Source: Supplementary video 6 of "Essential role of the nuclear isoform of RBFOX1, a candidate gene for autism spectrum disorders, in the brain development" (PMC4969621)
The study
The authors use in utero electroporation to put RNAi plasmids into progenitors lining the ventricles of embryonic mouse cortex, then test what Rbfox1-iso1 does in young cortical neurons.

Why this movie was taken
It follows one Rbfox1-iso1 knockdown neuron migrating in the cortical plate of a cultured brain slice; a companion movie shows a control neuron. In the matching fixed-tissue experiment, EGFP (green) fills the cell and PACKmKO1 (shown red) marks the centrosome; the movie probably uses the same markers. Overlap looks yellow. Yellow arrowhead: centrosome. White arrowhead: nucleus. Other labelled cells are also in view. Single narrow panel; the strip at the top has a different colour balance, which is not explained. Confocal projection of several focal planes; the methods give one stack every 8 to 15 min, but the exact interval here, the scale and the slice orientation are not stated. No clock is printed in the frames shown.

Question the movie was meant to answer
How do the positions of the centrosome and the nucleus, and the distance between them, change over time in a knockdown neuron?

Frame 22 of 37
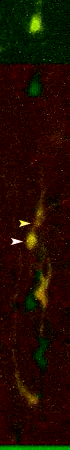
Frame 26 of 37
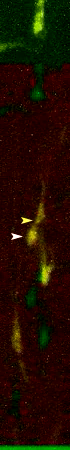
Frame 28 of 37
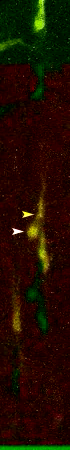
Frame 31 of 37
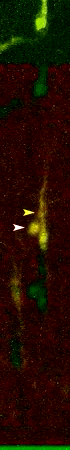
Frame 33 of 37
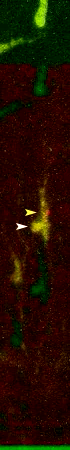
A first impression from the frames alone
The wide gap is nearly constant: centrosome and nucleus travel together as if joined by a fixed spacer. Seen: after the gap reopens (about frames 15-21), it stays almost unchanged for some 16 frames. Over that time both arrowheads advance by roughly the same total, more than the gap itself. This corrects the notes' picture of a nucleus that simply fails to follow, because the nucleus does follow, at the centrosome's pace and a fixed distance behind. The centrosome also advances much more slowly than before frame 15, so the whole unit is slow. Known: locomoting neurons normally alternate gap widening and closing. Inference: microtubule coupling may carry load without shortening, either as a stiff perinuclear cage or because dynein stalls against resistance. Loss of Rbfox1-iso1 could thus suppress the switch from towing to closing and leave the linkage intact. Drift or habitual arrow placement could produce some of the constancy.

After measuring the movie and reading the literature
Long-lasting wide nucleus-centrosome gap, later closed
In one knockdown neuron (1 of 1 filmed with both markers) the arrowheads for nucleus and centrosome stay about 20 micrometres apart for 17 frames, a flat stretch the paper already plots; their joint advance may be largely tissue drift, and the gap had closed before and appears to close again in the last frame.

Two needed tests could not be settled. The cell's own advance is not separable from tissue drift, and the centrosome is not reliably resolved. Everything below concerns one knockdown neuron, the only one filmed with both markers.

Migrating cortical neurons usually send the centrosome ahead and then pull the nucleus after it, so the gap opens and closes. In this Rbfox1-iso1 knockdown neuron the arrowhead gap reopens and then stays at 16.5 +/- 1.2 px for frames 20-36. This is not a product of choosing a calm window: 5,000 reshuffled tracks never gave one as tight, and no 17-frame window of the single control movie does (SD 3.7-4.5 px). The white arrowhead follows the visible soma (r = 0.99). 

Both arrowheads move up by 27-28 px, but background texture near the cell also moves up, by roughly 1-1.5 px per frame against 1.75 for the yellow arrow; single-step estimates sum to 15-25 px. These correlations are weak and vary with depth, and a landmark at the top does not shift, so I cannot say how much is drift. The statement that the pair travels farther than its own gap is therefore unsafe. The matched steps are also not special: r is 0.83 here and 0.82 in the control.

The mechanical reading is not supported. The cell closed its gap from 27 to 2 px by frame 15. In frame 37, one frame after the chosen window, the arrowheads meet; signal leaves the soma-bulge position and appears above it. A neighbour overlaps, so I call this second closure probable. That makes 2 of 2 open gaps closed, one clear and one probable: late closing, not lost closing. At the yellow arrow, excess red is the local maximum in 6 of 17 frames, while an injected spot is found in 17 of 17. The 'spacer' thus runs from a visible soma to a hand-placed mark.

The paper has already plotted the flat gap. Fig. 6d matches these arrowheads at r = 0.97 over frames 1-36 and the text calls the distance elongated and prolonged. The closing at frame 37 is in the movie but not in the plot. The nearest other papers I opened show synchronous movement with a short gap and a wide gap with a stationary cell.

My best account, about 60% likely for this cell, is a prolonged open-gap phase with delayed nuclear catch-up. What is left as new is small: equal advance of two arrowheads in image coordinates. A fixed spacer, dynein stall, microtubule cage or a role of Rbfox1-iso1 in the constancy are all untested here.

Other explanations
The first two can coexist with the best explanation.
1. The joint advance is mainly tissue drift, with the cell nearly stalled and the gap held open (about 40% as the main source of the advance). For: upward texture shift near the cell of about 1-1.5 px/frame against an arrow speed of 1.75. Against: weak correlations, differs by band, steps uncorrelated, top landmark still.
2. Arrow-placement habit explains part or all of the constancy (about 25%). For: no reliable red spot; the live plateau of about 20 um is beyond the fixed-cell maximum of about 17 um (Fig. 6c), so the live landmark may differ. Against: a neck and swelling ahead of the soma in frames 22-27; authors may have had a better red channel.
3. Load-bearing fixed spacer with closing suppressed by Rbfox1-iso1 loss (about 3%). For: tight gap. Against: 2 of 2 gaps closed, the second probably; shared steps equally strong in the control (0.82); no microtubule test.

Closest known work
Nearest: PMC4969621 (source, opened): the same cell's flat gap is plotted; only the separate positions and the frame-37 closure are extra. PMC4522564 (opened at matching passages): interneurons on N-cadherin show synchronous movement with speed ratio about 1 and a short gap; on cortical cells the gap swings 0-20 um. Same: co-travel. Differs: short gap, fast cells. PMC7362644 (opened at matching passages): BicD2 K775X gives a larger N-C distance and a cell that stays stationary after the centrosome enters the leading process; if drift explains the advance here, this is very close. PMC8353494 (opened at matching passages): CAMDI and the dilation, no constant gap seen. PMC5709915 (opened, search words not found). PMC4920171, PMC5331215, PMC4289176: abstract openings only. Left as new: only that both arrowheads advance equally in image coordinates, in 1 cell.

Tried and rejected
Drift as a negligible factor: rejected; my first reading (at most half of the advance) was too favourable, since steps sum to 15-25 of 28 px. Drift as the cause of the constant gap: rejected, it moves both markers alike. Step correlation as evidence for a special linkage: rejected, the control has the same value. Top-strip cell as a fixed landmark: rejected, it changes shape and moves out. Consistent red spot: not found, positive control worked. Displaced green 'ghost' cells: offset about 62-64 rows, equal to the top strip, in control too; a shifted-copy display or subtraction artefact is inferred, so they were not used as cells.

